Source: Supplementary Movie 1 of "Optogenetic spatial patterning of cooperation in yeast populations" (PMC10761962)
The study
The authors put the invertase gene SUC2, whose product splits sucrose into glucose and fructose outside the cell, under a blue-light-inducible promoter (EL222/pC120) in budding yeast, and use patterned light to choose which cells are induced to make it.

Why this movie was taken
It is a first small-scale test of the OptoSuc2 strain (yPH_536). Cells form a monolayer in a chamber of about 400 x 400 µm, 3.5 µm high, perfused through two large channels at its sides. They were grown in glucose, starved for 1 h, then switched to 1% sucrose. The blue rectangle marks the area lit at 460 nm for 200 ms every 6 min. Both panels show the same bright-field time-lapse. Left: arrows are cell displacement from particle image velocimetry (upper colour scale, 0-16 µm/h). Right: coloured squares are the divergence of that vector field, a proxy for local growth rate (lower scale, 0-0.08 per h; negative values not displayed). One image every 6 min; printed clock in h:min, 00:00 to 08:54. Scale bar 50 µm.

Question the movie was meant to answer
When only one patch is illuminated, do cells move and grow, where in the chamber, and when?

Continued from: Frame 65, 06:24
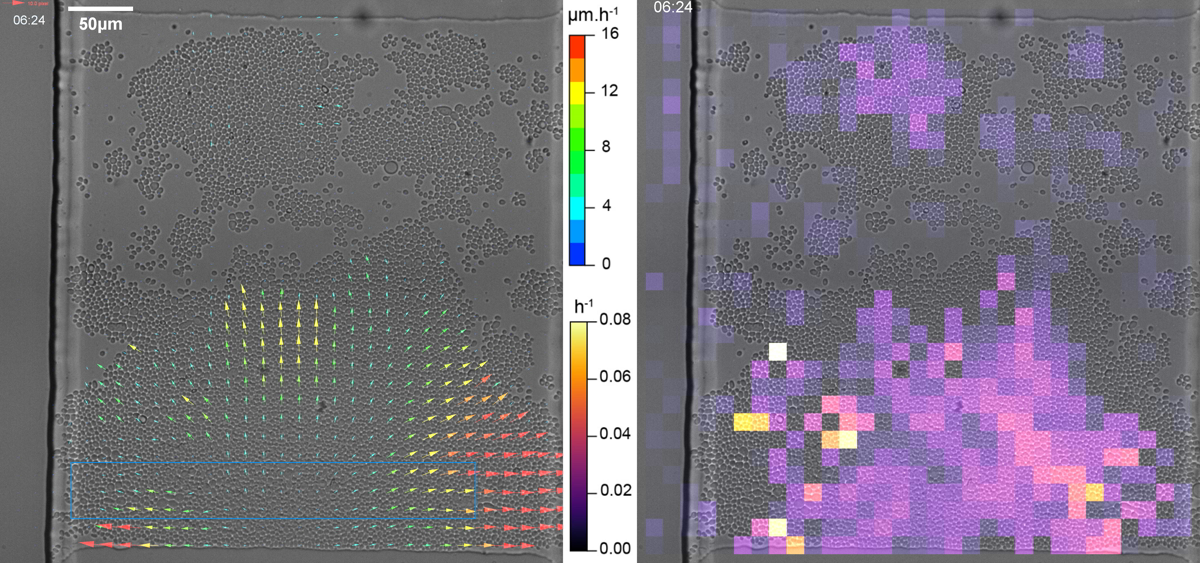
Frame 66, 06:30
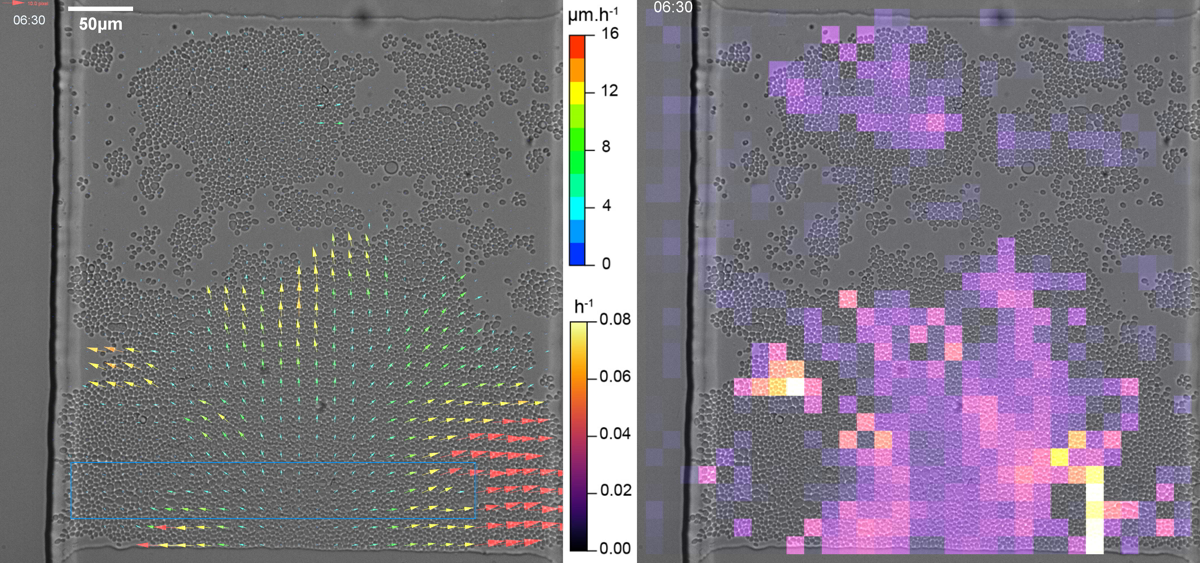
The growing sheet now carries the middle clusters along instead of being held up by them. On the side nearer the fast exit, cells merged into the front move deeper into the unlit gap at about 12 µm/h, and divergence of about 0.02-0.04 per hour extends into them. I stressed the clusters' resistance at 06:24, but it no longer stops the front here. These cells may be feeding on leaked hexose or simply being pushed. In six minutes the cells themselves shift by less than a cell width, so much of the change is the half-hourly map refresh.

Outflow at the near-channel exit stays at the scale limit and now begins farther inside the strip. The off-scale divergence column there marks the abrupt speed step, probably mostly a tracking artefact. At the opposite end, unlit cells beyond the strip stream toward the other channel at about 12-14 µm/h, but arrows are missing among their packed neighbours, so tracking is unreliable there too.

The far island still shows similar growth signal without clear spreading.

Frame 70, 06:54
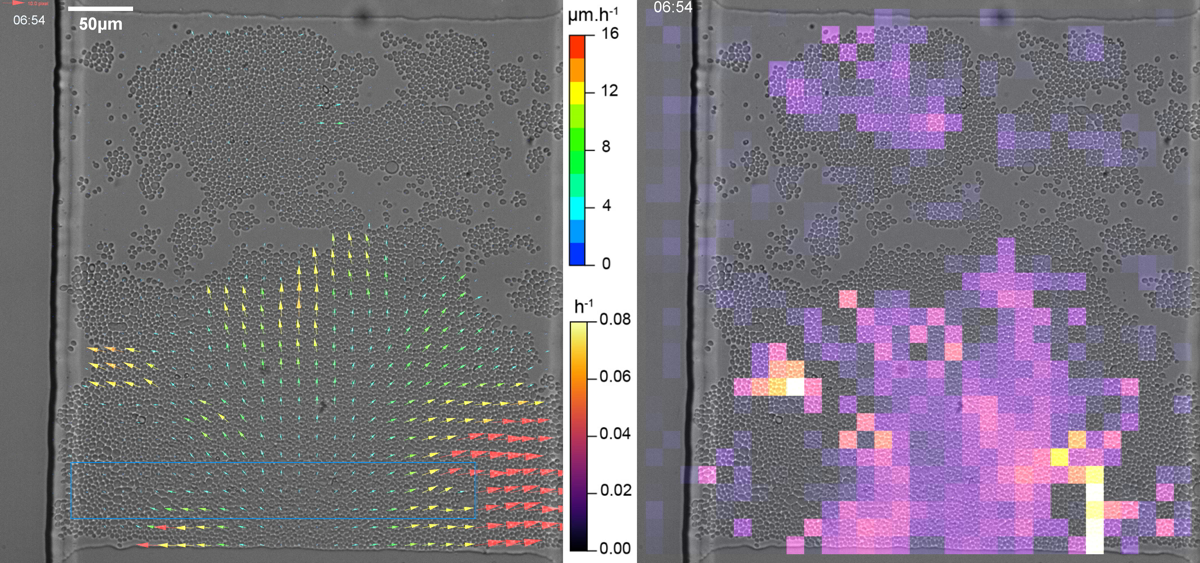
The sheet keeps expanding steadily, with no visible switch in behaviour. Cells along the inner front move a cell width or slightly more farther into the unlit gap, mainly near mid-chamber, narrowing the spaces before the remaining middle clusters. Cells followed directly there cover about 6-8 µm in 24 min, or 14-20 µm/h, somewhat more than the 12 µm/h on the map, so the mapped speeds are conservative. Growth in the packed cells behind is probably still driving this push, fed by hexose released from sucrose.

The displacement and divergence maps are the same as at 06:30, so they cannot show whether growth sped up, slowed or spread, and the off-scale column near the exit is simply carried over.

The far island, still separate from the strip's own cells, gains about 2% in area in this time as it presses against the next dark island. That is more than its mapped 0.02-0.04 per hour predicts, so its cells are growing faster than the map suggests, on leaked enzyme or distant sugar.

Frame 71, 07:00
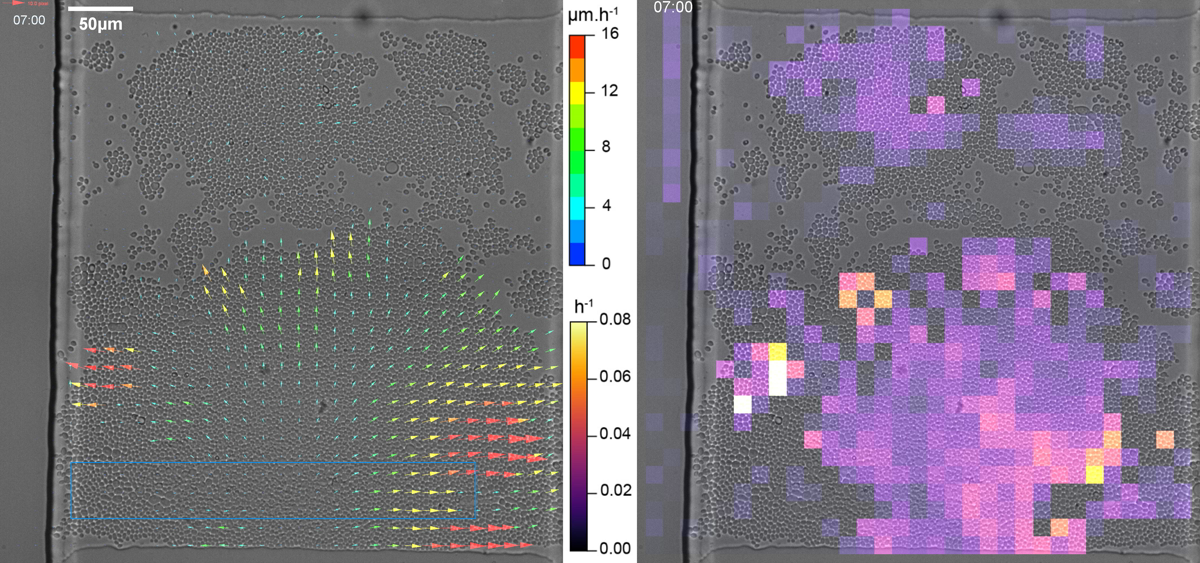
The sheet is now growing more as one body, and its push is spread more evenly toward the open sides. In this refreshed map, divergence of about 0.02-0.035 per hour covers the unlit cells behind the inner front almost without breaks, so growth well outside the strip persists, probably on shared hexose. The central front has eased to mostly 6-10 µm/h, while cells on both its flanks fan outward at about 12, perhaps because the middle clusters ahead are now packed against it.

The off-scale column near the fast exit has gone, supporting a tracking artefact. Arrows just beyond the strip there are now short between two streams still at about 16 µm/h, so this is more likely lost tracking than stalled cells. Similar failure persists at the opposite wall.

The far island's divergence is more continuous, near 0.02-0.03 per hour, and smaller islands beside it show it too. That favours slow growth in the dark, but comparable values over the cell-free wall side urge caution.

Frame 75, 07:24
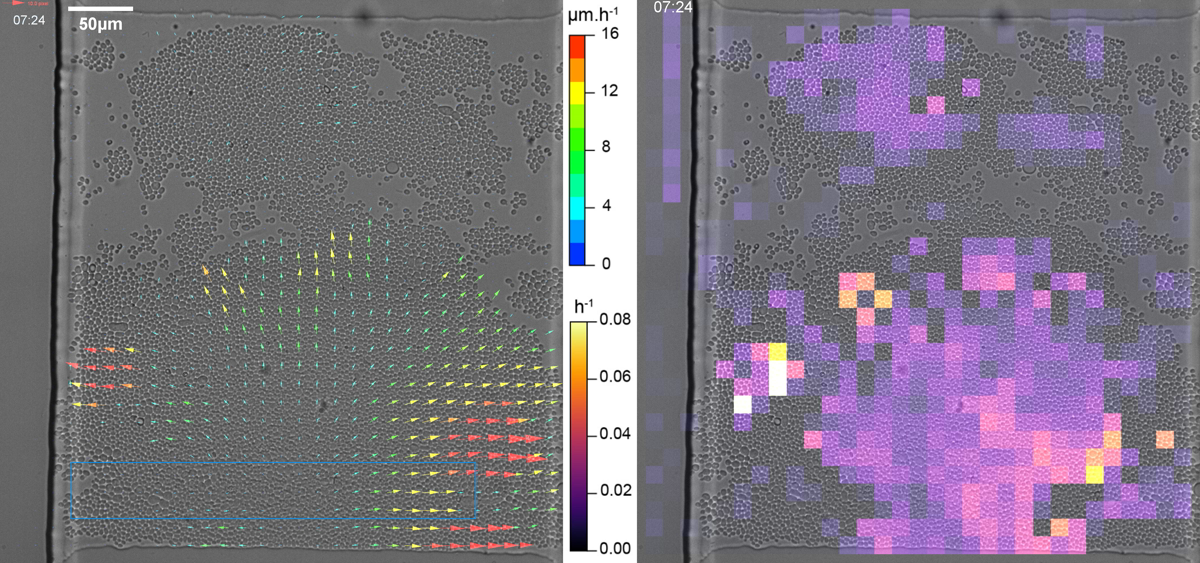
The sheet makes its first link with the dark cells ahead. Cells along the central inner front creep up to about a cell width farther into the unlit gap and press up against a packed clump that is itself joined to the far island, so a bridge of cells now spans the gap near mid-chamber. Bare medium remains on either side of it. No single cell needs to move itself: each enlarges and buds a little, and the push adds up outward.

Both maps are unchanged since 07:00, so they cannot show whether growth is speeding up or spreading. They do allow an estimate of rate. From the nearly still centre, speed rises by about 0.07 per hour toward the front and 0.1 toward the fast exit. Expansion is the sum of both directions, so 0.15-0.2 per hour, or doubling in about 4 h, though loosening at the exit may inflate it. That resembles the lit patch hours earlier, so crowding has not visibly slowed growth.

The far island gains about 3% in area in these 24 min. Part may now be clumps gathered at its edge, but its core is expanding too.

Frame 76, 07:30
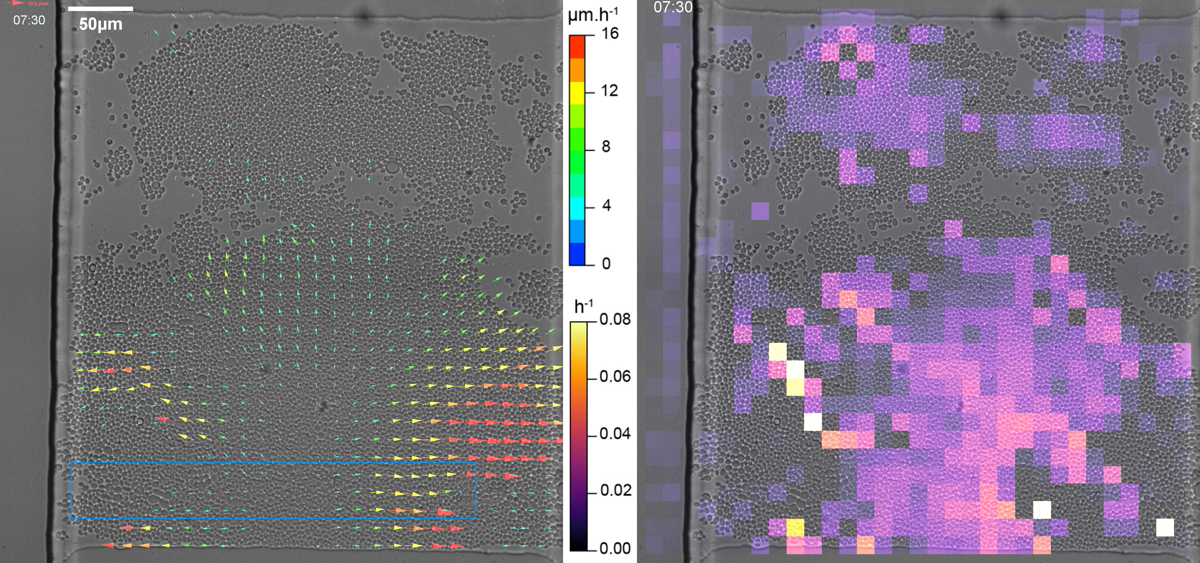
The sheet now sends more of its growth out through the open sides and less into the narrowing unlit gap. In this refreshed map, cells on both flanks of the inner front have slowed from about 12 to roughly 6-8 µm/h, while the broad stream to the near channel stays at or near the scale limit. Divergence behind the front has not fallen: it remains about 0.02-0.045 per hour from the strip well into unlit cells. The slowing is therefore probably mechanical, with clusters packed ahead resisting the push, rather than a loss of sugar.

On the opposite side, arrows now follow cells from deeper in the sheet to the far channel at about 12 µm/h, supporting earlier lost tracking there. The off-scale squares along that stream's edge again mark broken tracking.

Faint arrows, a few µm/h, now reach the far island's near edge. The sheet may be starting to push it, so its motion is becoming weaker evidence for its own growth.

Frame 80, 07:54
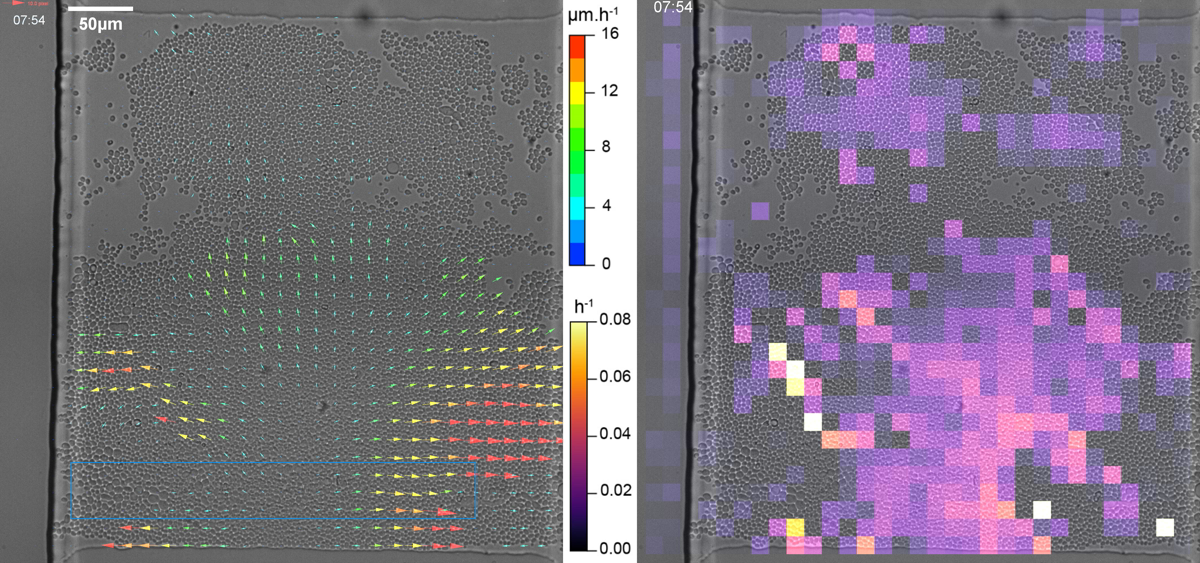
The sheet closes most of the open space near mid-chamber and joins the far clusters broadly, while growth continues behind it without a visible new phase. Cells at the front shift by up to about a cell width, and the central gap that held small loose clumps is now almost entirely filled, so front and far island meet over a wide stretch. Two cell-free pockets remain, one toward each side channel, and both shrink. The front is slowed, not blocked, by the clusters ahead.

As these gaps close, more new cell area must leave through the side channels. In other work, yeast growing in confinement build up pressure that slows their division; here the open exits probably limit that. Closer packing may also help hexose from the producers reach cells farther into the dark.

Both maps are unchanged since 07:30, so they say nothing new about growth rate. The far island's covered area still rises by about 3% in 24 min, mostly by filling gaps at its edges and between it and its neighbours, so growth there continues although its outermost margins shift little.

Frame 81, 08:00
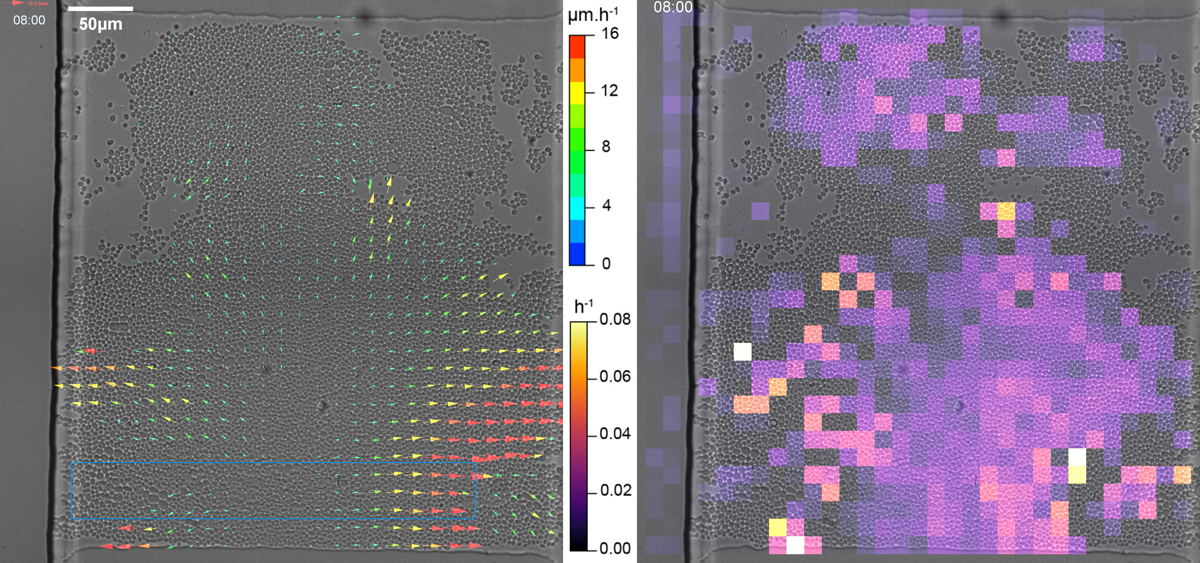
The sheet, already in contact with the far island, now pushes on it and into the last pockets. In the refreshed map, cells bordering the remaining pocket on the near-channel side of mid-chamber move toward the island at about 12 µm/h; the pocket is still open, with a narrow inner end. This group probably has the only free space left in its path, so the mechanical slowing I described at 07:30 is not uniform. Faint arrows of a few µm/h, mostly pointing away from the strip, now run through much of the island. Its movement alone therefore no longer indicates its own growth. Being pushed cannot make a packed core spread, however, and the core keeps positive divergence of about 0.02-0.03 per hour, so its cells are still growing.

Behind the front, divergence is more even, mostly about 0.02-0.035 per hour, and reaches unlit cells nearer the near channel. That fits hexose shared well beyond the lit cells, with no sign of pressure stopping growth. Outflow there stays at the scale limit. Toward the far channel, several off-scale squares have given way to patchy values with smoother arrows, again pointing to earlier tracking errors.

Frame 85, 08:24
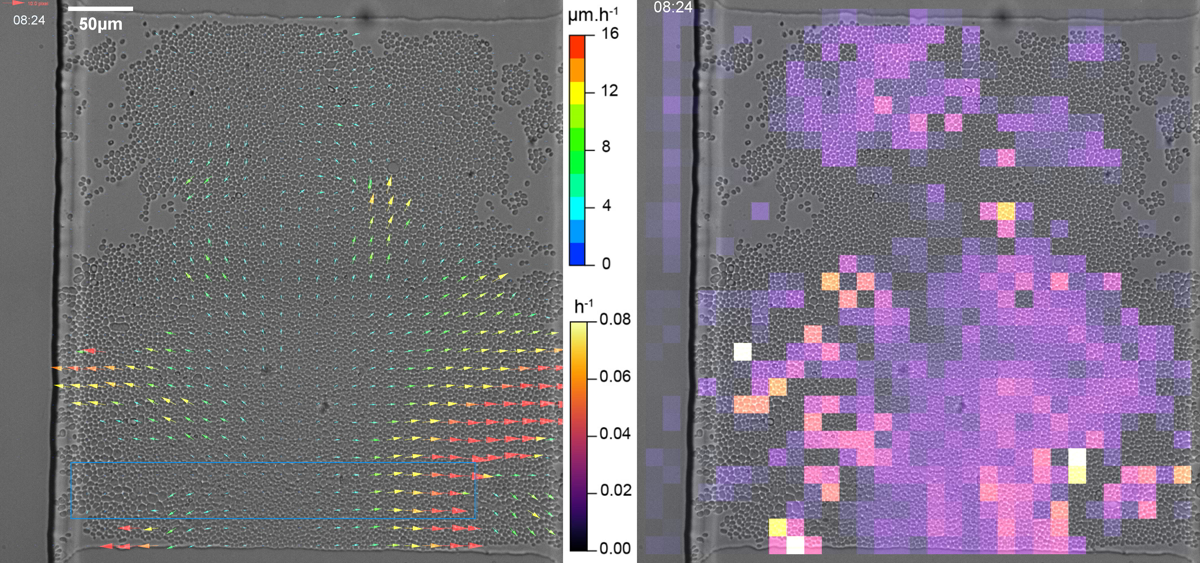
The growing sheet and the far island become one nearly continuous monolayer. The pocket on the near-channel side of mid-chamber, the last gap between them there, all but fills with cells, leaving open space mainly near that channel. On the far-channel side, the sheet's edge advances by roughly one to two cell widths, takes in loose clumps and narrows the other pocket.

The island's margin beside that pocket also shifts slightly outward. Push from the sheet probably contributes, because a small detached clump next to it hardly moves. Yet that clump has itself been adding cells through the movie without touching the sheet, so dark cells are growing as well as being pushed. Closing the gaps lets growth among producers and hexose-fed neighbours push cells much farther away, and should slow the loss of sugar to perfusion between them.

Both maps are unchanged since 08:00, so they cannot show whether the island's growth has responded.

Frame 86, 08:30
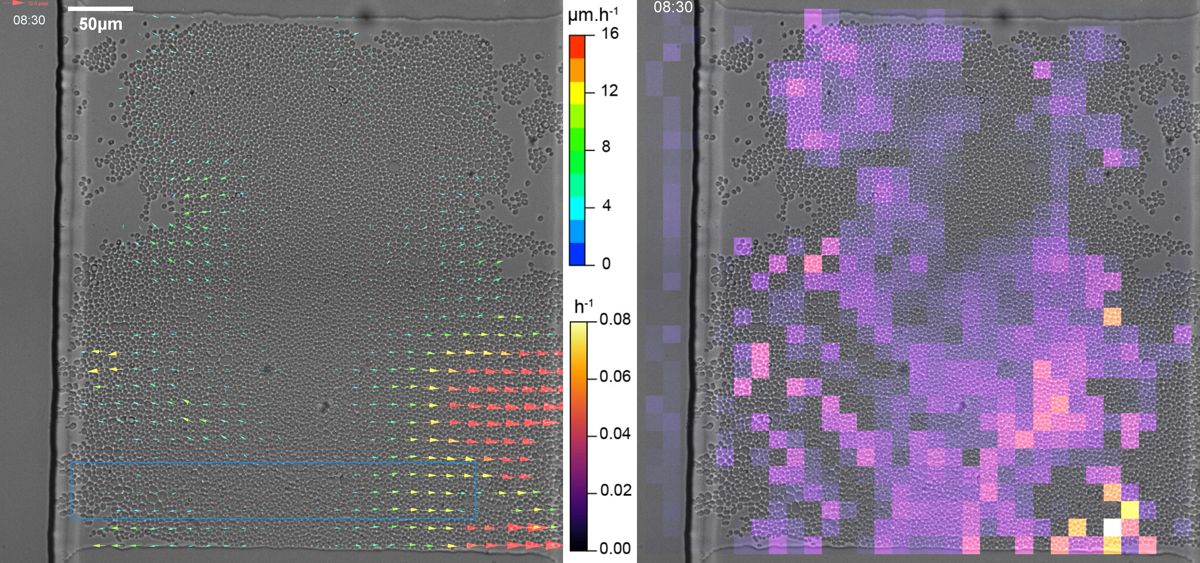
The sheet and far island are now mechanically one body, so new cell area leaves mainly through the remaining open sides. In this refreshed map, the 12 µm/h surge toward the island near mid-chamber has fallen to a few µm/h, as expected once the gap it was filling closed. On the far-channel side, cells at the junction now turn sideways toward that side's open pocket at about 4-8 µm/h. Outflow to the near channel stays at the scale limit; the 0.04-0.06 per hour band where it accelerates probably combines growth with stretching.

Weak divergence of about 0.01-0.03 per hour now bridges part of the formerly blank junction. Compaction there has probably eased, revealing expansion of unlit cells, perhaps fed by shared hexose. The island's own signal is weaker and shifted toward its far-channel side, but cells followed through its core still draw apart at about 0.1 per hour, so it has not stopped growing.

Arrows near the far channel are now fewer and inconsistent, so its apparent slowing is probably partly lost tracking.

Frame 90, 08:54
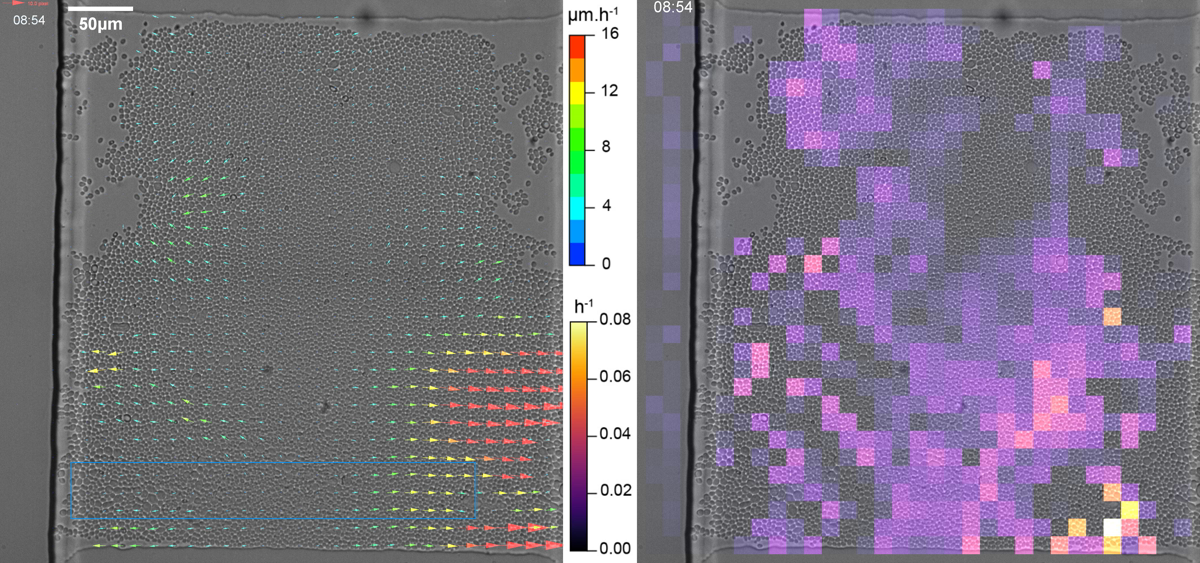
The joined sheet keeps expanding to the last recorded frame, with no visible halt or new phase. Its edge beside the far-channel pocket advances one to two cell widths, and the notch behind a small clump closes as sheet cells fill it. Recognisable cells closer to the strip drift only 2-3 µm toward that channel, or about 5-7 µm/h. I put the slowing there at 08:30 partly down to lost tracking, but these cells suggest much of it is real, perhaps because the wider pocket and near channel now take up more of the push.

The maps are unchanged since 08:30, so they give no new growth rates. Overall, growth began in and around the lit strip after roughly an hour's lag, settled at about 0.13-0.2 per hour, then extended far into the dark, as shared hexose from induced producers would predict. Dark cells as far off as the island also grew on their own, about a third as fast at first and over half as fast later. Whether distant sugar, leaky expression or stray light fed them cannot be told without an unlit control.

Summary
Blue light should make EL222 switch on SUC2 in lit cells. Their secreted invertase then splits sucrose outside the membrane, so much of the hexose can feed neighbours.

Starved cells stayed almost still for about an hour, apart from a few small buds. From 01:00-01:30 the dense patch in and beside the lit strip grew, its area rising about 12-15% per hour (doubling in 4-6 h), and by 02:12 its inner-margin cells were moving. From about 03:00 it expanded as a sheet, with cells streaming along the end wall and into the unlit gap by 03:54 (10-12 µm/h on the map, 15-20 when followed directly). Growth spread along nearly the whole strip by 05:24. By 06:24 the main outflow had moved to the channel the strip stops short of, beyond the arrow scale.

Each cell enlarges and buds only slightly, but in a monolayer these pushes add up outward. The sheet first linked with the far island through a packed clump by 07:24, met it broadly by 07:54-08:00, and closed the last gap near mid-chamber around 08:24-08:30. Outflow continued at 08:54 and growth never visibly stopped.

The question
Partly answered. Cells do move and grow, earliest and fastest in and beside the lit strip, after roughly an hour's lag. Sustained expansion follows from about 03:00, and growth later reaches well into unlit cells (05:54-07:30). Fast motion is not the same as fast growth: cells at exits are carried by those behind them.

The frames do not show why dark cells grow. Shared hexose fits best near the strip, but leaky SUC2, carried-over invertase and stray light remain possible. The strip also began with one of the densest patches, and there is no unlit control. The maps refresh half-hourly, tracking fails near the exits, and the mapped growth rates are several times lower than the area the cells actually gain.

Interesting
Dark cells grow well before the sheet reaches them. The far island's area rose about 0.04 per hour up to 03:24 and 0.08-0.09 by 06:00, against 0.13-0.2 in the sheet; an isolated clump about 230 µm from the strip and close to a channel roughly doubled its cells by 06:00. I am sure of growth, not of its cause. Growth falls off only weakly with distance, and a clump beside a perfused channel should get little shared sugar, which favours some leak. Another light-controlled SUC2 yeast also grows slowly in the dark through leak (PMC8386412). Yet on agar in the study's Movie 3, dark cells grow sooner beside wider lit lines, so shared sugar matters too. An unlit chamber, a strain lacking SUC2 and altered perfusion would separate the two.

Early mapped divergence peaked just beyond the lit border (02:12-03:24). Followed directly, expansion peaked inside the strip or at its border, so there is no firm sign that unlit neighbours outgrew producers. Cells pushed out of the light carry their invertase with them, which blurs the border. A fluorescent SUC2 reporter and single-cell tracking would test who is feeding whom.

Outflow shifted from one side channel at 03:54 mainly to the other by 06:24 and stayed there. Once a stream opens, it may offer less resistance and draw more of the push. The shift is clear, but the mechanism is a guess and unequal tracking contributes. Centred strips, chambers with one exit closed and single-cell tracking could test it.

